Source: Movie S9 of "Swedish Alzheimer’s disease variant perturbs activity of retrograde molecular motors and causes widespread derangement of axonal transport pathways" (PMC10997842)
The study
The authors make neurons from human H9-derived neural stem cells, add normal APP (APPwt) or APP with the Swedish variant (APPswe), and film how cargoes move along axons.

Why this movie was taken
It belongs to the early endosome experiments. Neurons carry fluorescently tagged Rab5, a marker of early endosomes. Movies S9 and S10 are cited together for APPwt with RFP-Rab5 and APPswe with EGFP-Rab5; S9 is probably the former, but the caption does not say, and a Rab5-only control is possible. There is one panel, a single thin process. The colours look like an intensity scale (blue dim, white bright), not separate markers. Live confocal imaging, 63x; the paper gives 2 frames per second for 30 s or 4 for 60 s, and does not say which applies here. No clock; scale bar length not given. The frames do not mark which end faces the cell body.

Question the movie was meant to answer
How do Rab5-positive particles behave in the axon over the recording: do they move, in which direction, and how steadily?

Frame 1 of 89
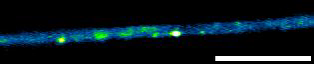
The neuron's axon is a narrow tube of parallel microtubules along which early endosomes, formed from vesicles internalised at the plasma membrane, are carried and sorted. Rab5 marks them because, in its GTP-bound form, it sits on their membrane and recruits tethering and fusion factors; in its GDP-bound form it is extracted back into the cytosol. In other neurons, dynein draws such endosomes toward the cell body and kinesins pull them outward, and the balance often gives short runs, reversals and long pauses. APP passes through this compartment, where BACE1 can cleave it. The Swedish variant favours that cut, so the study asks whether it alters endosome movement; this axon probably carries normal APP.

At the start, Rab5 is split between a dim signal filling the axon, probably cytosolic protein plus vesicles too small to resolve, and a few concentrated spots. One spot is far brighter than the rest, and a second compact one lies further along the same edge. Between them are broader patches that could be clustered or enlarged endosomes, while the stretch beyond the brightest spot holds only faint puncta. Brightness could reflect more Rab5, fused endosomes or overexpression. A single frame cannot tell whether any of these endosomes is moving or docked.

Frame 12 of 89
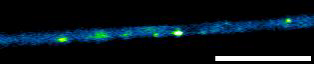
The axon now shows two endosome behaviours side by side: most Rab5 endosomes are held in place while a few move. The brightest endosome, the compact one further along the same edge and the small spot between them keep their spacing, and their slight common shift is probably movement of the axon itself. They may be tethered to actin or the membrane, or held by opposing motors.

Beyond the brightest endosome, a faint punctum on the opposite edge creeps toward it over the first several frames, then slows and dims, as if a motor-driven run had ended in a pause. Near the far end, a compact endosome appears within the last two frames where there was only diffuse Rab5. It probably ran in quickly from outside the field, though it could have risen into focus; its next position should tell. The broad patches weaken, perhaps as clustered vesicles disperse or leave focus. Without known polarity, neither direction can be called retrograde.

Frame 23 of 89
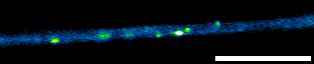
A motor team carries the newly arrived Rab5 endosome inward from the far end in a sustained run of about one scale-bar length, with no reversal. That supports entry by transport rather than a rise into focus. Every third frame repeats the one before, so apparent stops of one frame are not pauses; in the distinct images the endosome advances at a fairly even 0.15 scale-bar lengths per image, overtaking the slower punctum on that edge without changing pace. Only the last step, beside the brightest endosome, is shorter, by about 40%. The two remain distinct, so this could be a crowded track, a brief tether or ordinary variation; fusion is not shown.

The slower punctum resumes its creep the same way and ends brighter, perhaps through a focus change or contact with the passing endosome. The compact endosome on the other side of the brightest one, steady until now, also creeps in that direction by about 0.08 scale-bar lengths while its neighbours barely shift, so it is not rigidly anchored. Probably the same motor type draws all three, with the slow ones under more drag or opposing force. The broad patches persist, arguing against dispersal.

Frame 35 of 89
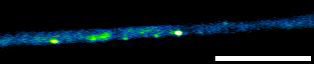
The mobile Rab5 endosome's motors carry it past the brightest endosome without stopping, and it continues in the same direction for about another scale-bar length. The brightest endosome stays in place, so this was a pass without lasting fusion, probably on a separate microtubule track. Once repeated frames are set aside, the run is unidirectional and fairly steady at about 0.12 scale-bar lengths per image, roughly a fifth slower than its approach. More drag or opposition in this crowded stretch, or loss of some engaged motors, could each cause this. The runner then overlaps the broad patch, which brightens and, by the last frame, stretches in the direction of travel as the runner begins to emerge, suggesting it is passing through, although brief fusion or tethering remains possible.

In that last frame diffuse Rab5 also brightens along the axon from the patch to the near end, and a small sharp punctum appears between the patch and the brightest endosome, while the far stretch is unchanged. So sudden a change probably reflects a local focus shift rather than Rab5 influx.

The slower punctum on the far side reverses, creeping back outward by just under a tenth of a scale-bar length. This weakens my suggestion that one motor type draws all three; an opposing motor may have taken over. The other compact endosomes show no sustained displacement, so the earlier creep has not continued.

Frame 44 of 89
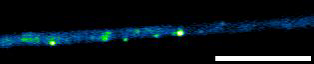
The mobile Rab5 endosome's motors pull it clear of the broad patch and carry it on in the same direction for about two-thirds of a scale-bar length, past the compact endosome and toward the near end. Its departure leaves the patch in place as a separate structure, so that overlap was a pass rather than lasting fusion. Its advance keeps roughly the pace it had before the patch, with no visible reversal. This suggests one motor type dominates throughout, though polarity still prevents calling it dynein or kinesin.

The runner becomes dimmer and more elongated during this stretch, just as diffuse Rab5 around it has brightened, so it is followed by its continuous advance rather than its brightness. It may be stretching into a tubule, travelling as a loose vesicle cluster or, since the surrounding signal changed with it, lying in a different focal plane. Meanwhile, the compact endosome creeps slightly in the runner's direction and the brightest slightly the opposite way, while the spots between barely move. That argues against drift of the whole axon and suggests weak, opposing local forces on loosely anchored endosomes.

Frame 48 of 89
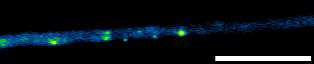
The motors keep pulling the mobile Rab5 endosome in the same direction, over roughly a quarter to a third of a scale-bar length, until it reaches the near end of the imaged axon. Its advance shows no reversal or long stop, as expected of a motor team working against little opposition. It stays diffuse for most of the way, and the signal then brightens at the edge of the field. A dim Rab5 patch already sat just inside that edge before the runner came up to it, so the brightening is at least partly overlap of the two; refocusing or regrouping of a loose vesicle cluster could add to it. The field edge cuts the runner off, so its final shape is uncertain.

The broad patch now resolves into two spots side by side across the axon, so it is probably two neighbouring endosomes rather than one enlarged one. These and the other parked endosomes show no sustained travel. The brightest endosome dims in place, more likely from defocus or bleaching than Rab5 release, since the small spots fade too.

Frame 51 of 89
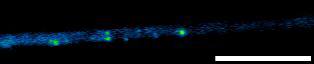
The mobile Rab5 endosome has most likely been carried out of the imaged axon, since the concentrated spot at the near end is gone and only a dim, broad Rab5 patch remains just inside it. That fits its motors continuing without a pause at the edge. The patch lies where a similar one was visible while the runner was still approaching, so it is probably a resident endosome or cluster that the runner passed; the same cargo pausing out of focus is less likely, though not excluded.

The other Rab5 endosomes stay parked: the neighbouring pair remains two distinct spots, which supports the reading of separate endosomes, and the brightest and compact endosomes shift only minimally. The two small puncta between the pair and the brightest endosome fade almost in place, and the slow punctum beyond the brightest one is now hard to separate from cytosolic Rab5. Because several endosomes dim together, and the diffuse signal dims most along the far stretch, defocus is likelier than coordinated Rab5 release, with bleaching a possible contributor.

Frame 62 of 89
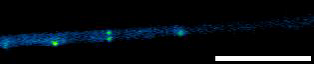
No motor-driven run is seen crossing the axon in this interval, and the remaining Rab5 endosomes stay parked, so bright long-range transport here is intermittent. The neighbouring pair shifts slightly outward, its two members briefly out of step, while the formerly brightest endosome edges slightly the other way. These moves cover only a few hundredths of a scale-bar length, more like slack in a tether or weak motor tugging than travel.

Diffuse Rab5 almost vanishes along the far stretch, whereas the half toward the near end keeps most of it. The formerly brightest endosome likewise dims and blurs, while the compact one tightens and becomes the brightest. Uniform bleaching cannot explain that gradient; the axon has probably tilted so that its far part lies out of focus. A faint endosome crossing there could therefore be missed. The compact endosome briefly has a faint shoulder that is gone by the end, but this is too weak to show fusion.

At the near end, the Rab5 patch dims and then condenses somewhat without leaving its place, as expected of a resident or paused endosome.

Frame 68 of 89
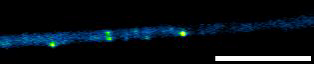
The Rab5 endosomes remain parked, and no motor-driven run crosses the axon, so the quiet period after the runner continues. The compact endosome creeps toward the near end and the formerly brightest one creeps outward, each by two to three hundredths of a scale-bar length, while the pair between them barely shifts. The outward creep reverses the latter's small inward shift, as expected of an endosome wobbling on a tether or between opposing motors, although slight stretching of the axon could also separate the two.

The formerly brightest endosome regains its Rab5 signal almost in place, the pair dims and recovers, and faint puncta reappear between them. Together with a brighter far stretch, this points to refocusing, so bleaching, which I had offered earlier, cannot be the main cause of the fading. Gradual Rab5 recruitment is possible but need not be invoked. The reappearing punctum on the same edge as the brightest endosome lies nearly a tenth of a scale-bar length nearer the near end than the one that faded, so either it crept while dim or it is a different endosome. Another faint punctum now shows just inside the brightest endosome, on the opposite edge.

At the near end, the patch spreads into the diffuse signal but keeps its place.

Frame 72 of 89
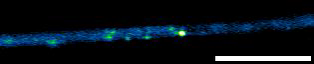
The axon's Rab5 endosomes remain parked, with only local movement and no long motor-driven run. The clearest movement is in the neighbouring pair: one member creeps steadily outward by about five hundredths of a scale-bar length and dims, while its partner stays put. This renewed separation strengthens the case for two endosomes with independent motor or tether contacts.

The brightest endosome gains Rab5 signal almost in place, the small punctum nearest it sharpens, and the faint punctum just inside it on the opposite edge brightens. Meanwhile, the compact endosome dims, broadens and shifts toward the axon's midline by about three hundredths of a scale-bar length, although the axon beside it barely moves. Opposite brightness changes at the two sites fit a slight tilt of the axon through focus better than Rab5 recruitment at one and release at the other; the compact endosome's sideways shift may be real, or may mean that a neighbour now dominates its signal. The brightening punctum barely travels, so its gain is probably also focus, though Rab5 recruitment is not excluded.

At the near end, Rab5 signal condenses at the edge, then slightly further inside: either an endosome entering outward, opposite to the runner, or the resident patch refocusing.

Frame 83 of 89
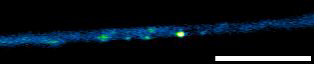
A motor team now carries a second Rab5 endosome along the axon: the faint punctum just inside the brightest endosome, nearly still until now, travels about a fifth of a scale-bar length toward the near end, the runner's direction. It barely moves at first, then advances at about 0.03 scale-bar lengths per distinct image, with one brief pause and no clear reversal. It keeps to the opposite edge and by the end has almost drawn level with a parked punctum that stays put. It is about four times slower than the runner, suggesting fewer engaged motors, more drag or stronger opposition.

One member of the neighbouring pair slides the same way by under a tenth of a scale-bar length, then stops, edges back slightly and brightens. Its fainter partner stays nearly in place, strengthening the case for independent attachments. The brightest endosome and small puncta remain parked, so whole-axon drift cannot explain these movements. At the near end, the condensed Rab5 signal fades without advancing, so an entering endosome is unsupported.

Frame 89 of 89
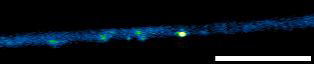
The second mobile Rab5 endosome is pulled further toward the near end, by about an eighth to a seventh of a scale-bar length, then stalls over the last few frames. Early in this stretch it comes level with the parked punctum, their signals briefly joining across the axon, and then slips past, so the two probably use separate tracks; lasting fusion is not seen. It stalls where a faint punctum on its own edge had already been visible, so it may have reached another endosome or the same obstacle or tether, though so short a stop could be only a pause.

Only in the last frame, after the mobile endosome has moved ahead, does the parked punctum lie about five hundredths of a scale-bar length further the same way. The smaller punctum and the pair hold position, so local motor engagement or a loosened tether fits better than axon drift; a link between the two endosomes is only a guess. The compact endosome brightens and fades again almost in place, probably through focus.

Overall, this axon holds most resolved Rab5 endosomes nearly stationary, while the two clearest travellers move in one direction, one fast and fairly steady, the other slow and halting. Without known polarity, that direction cannot be called retrograde, and one axon cannot show an APP effect.

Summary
Rab5-positive early endosomes carry internalised cargo, including APP, along axonal microtubules; in other neurons, dynein and kinesins move them in opposite directions. Here most resolved endosomes stayed nearly stationary, while two travelled the same way. Every third frame repeats the one before, leaving 60 distinct images, which fits 2 per second for 30 s; that rate is inferred.

The runner appeared at frame 11, passed the brightest endosome around frames 24–25, reached the broad patch at frame 33, reached the near end by frame 48 and had probably exited by frame 51. It crossed about 3.2 scale-bar lengths without a clear reversal, losing roughly a quarter to a third of its speed on the way. The patch resolved into two neighbouring endosomes. A dim patch left at the near end was there before the runner arrived, so it is probably resident.

No long run was seen between frames 51 and 72, although the far stretch was then too dim, probably through tilt out of focus, to exclude faint ones. A second endosome, about four times slower, then moved about a third of a scale-bar length, stalling at frames 87–89. Parked endosomes crept locally, some in opposite directions. Brightness often dipped and recovered, more likely through focus than Rab5 exchange.

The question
Largely answered, except for true direction. Most Rab5 particles are parked or only creep, and a minority move. The runner (frames 11–48) and the second endosome (frames 72–89) both head toward the near end, the first fairly steadily, the second haltingly, neither with a clear reversal. A slow punctum did reverse between frames 23 and 35, so movement is not strictly one-way.

Retrograde or anterograde cannot be assigned because the cell body's position is unmarked. In mouse hippocampal axons fast Rab5 runs reach similar speeds both ways, near 1.9 µm/s, but are far more often retrograde (PMC6385319), so neither speed nor steadiness settles direction here. The runner averages about 0.125 scale-bar lengths per image, or 0.25 per second at the inferred rate; micrometres need the bar length. The construct is uncertain, and a single axon cannot show whether APP or the Swedish variant changes transport.

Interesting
First, the runner passed the brightest endosome and the pair without lasting fusion, although Rab5 promotes early endosome fusion. Separate tracks or insufficient contact could explain this. I am fairly sure of the passes, but brief contact or content exchange is unresolved. Two-colour cargo pulses with fast super-resolution imaging would test it.

Second, the compact and brightest endosomes separate by roughly 0.15 scale-bar lengths between frames 1 and 89. About half comes from the compact endosome's creep between frames 12 and 23, while the patch and the brightest endosome keep their spacing, which argues against uniform axon stretching and for local motor tugging on a loose tether. The separation is fairly certain, its cause is not. Photobleached marks on microtubules would reveal stretching; actin or motor inhibition would test tethering.

Third, the two travellers differ about fourfold in speed despite sharing a direction, perhaps through motor number, drag or opposing motors. The difference is clear, the mechanism a guess. Dual imaging of Rab5 and dynein or kinesin, with EB3 comets marking polarity, would help.

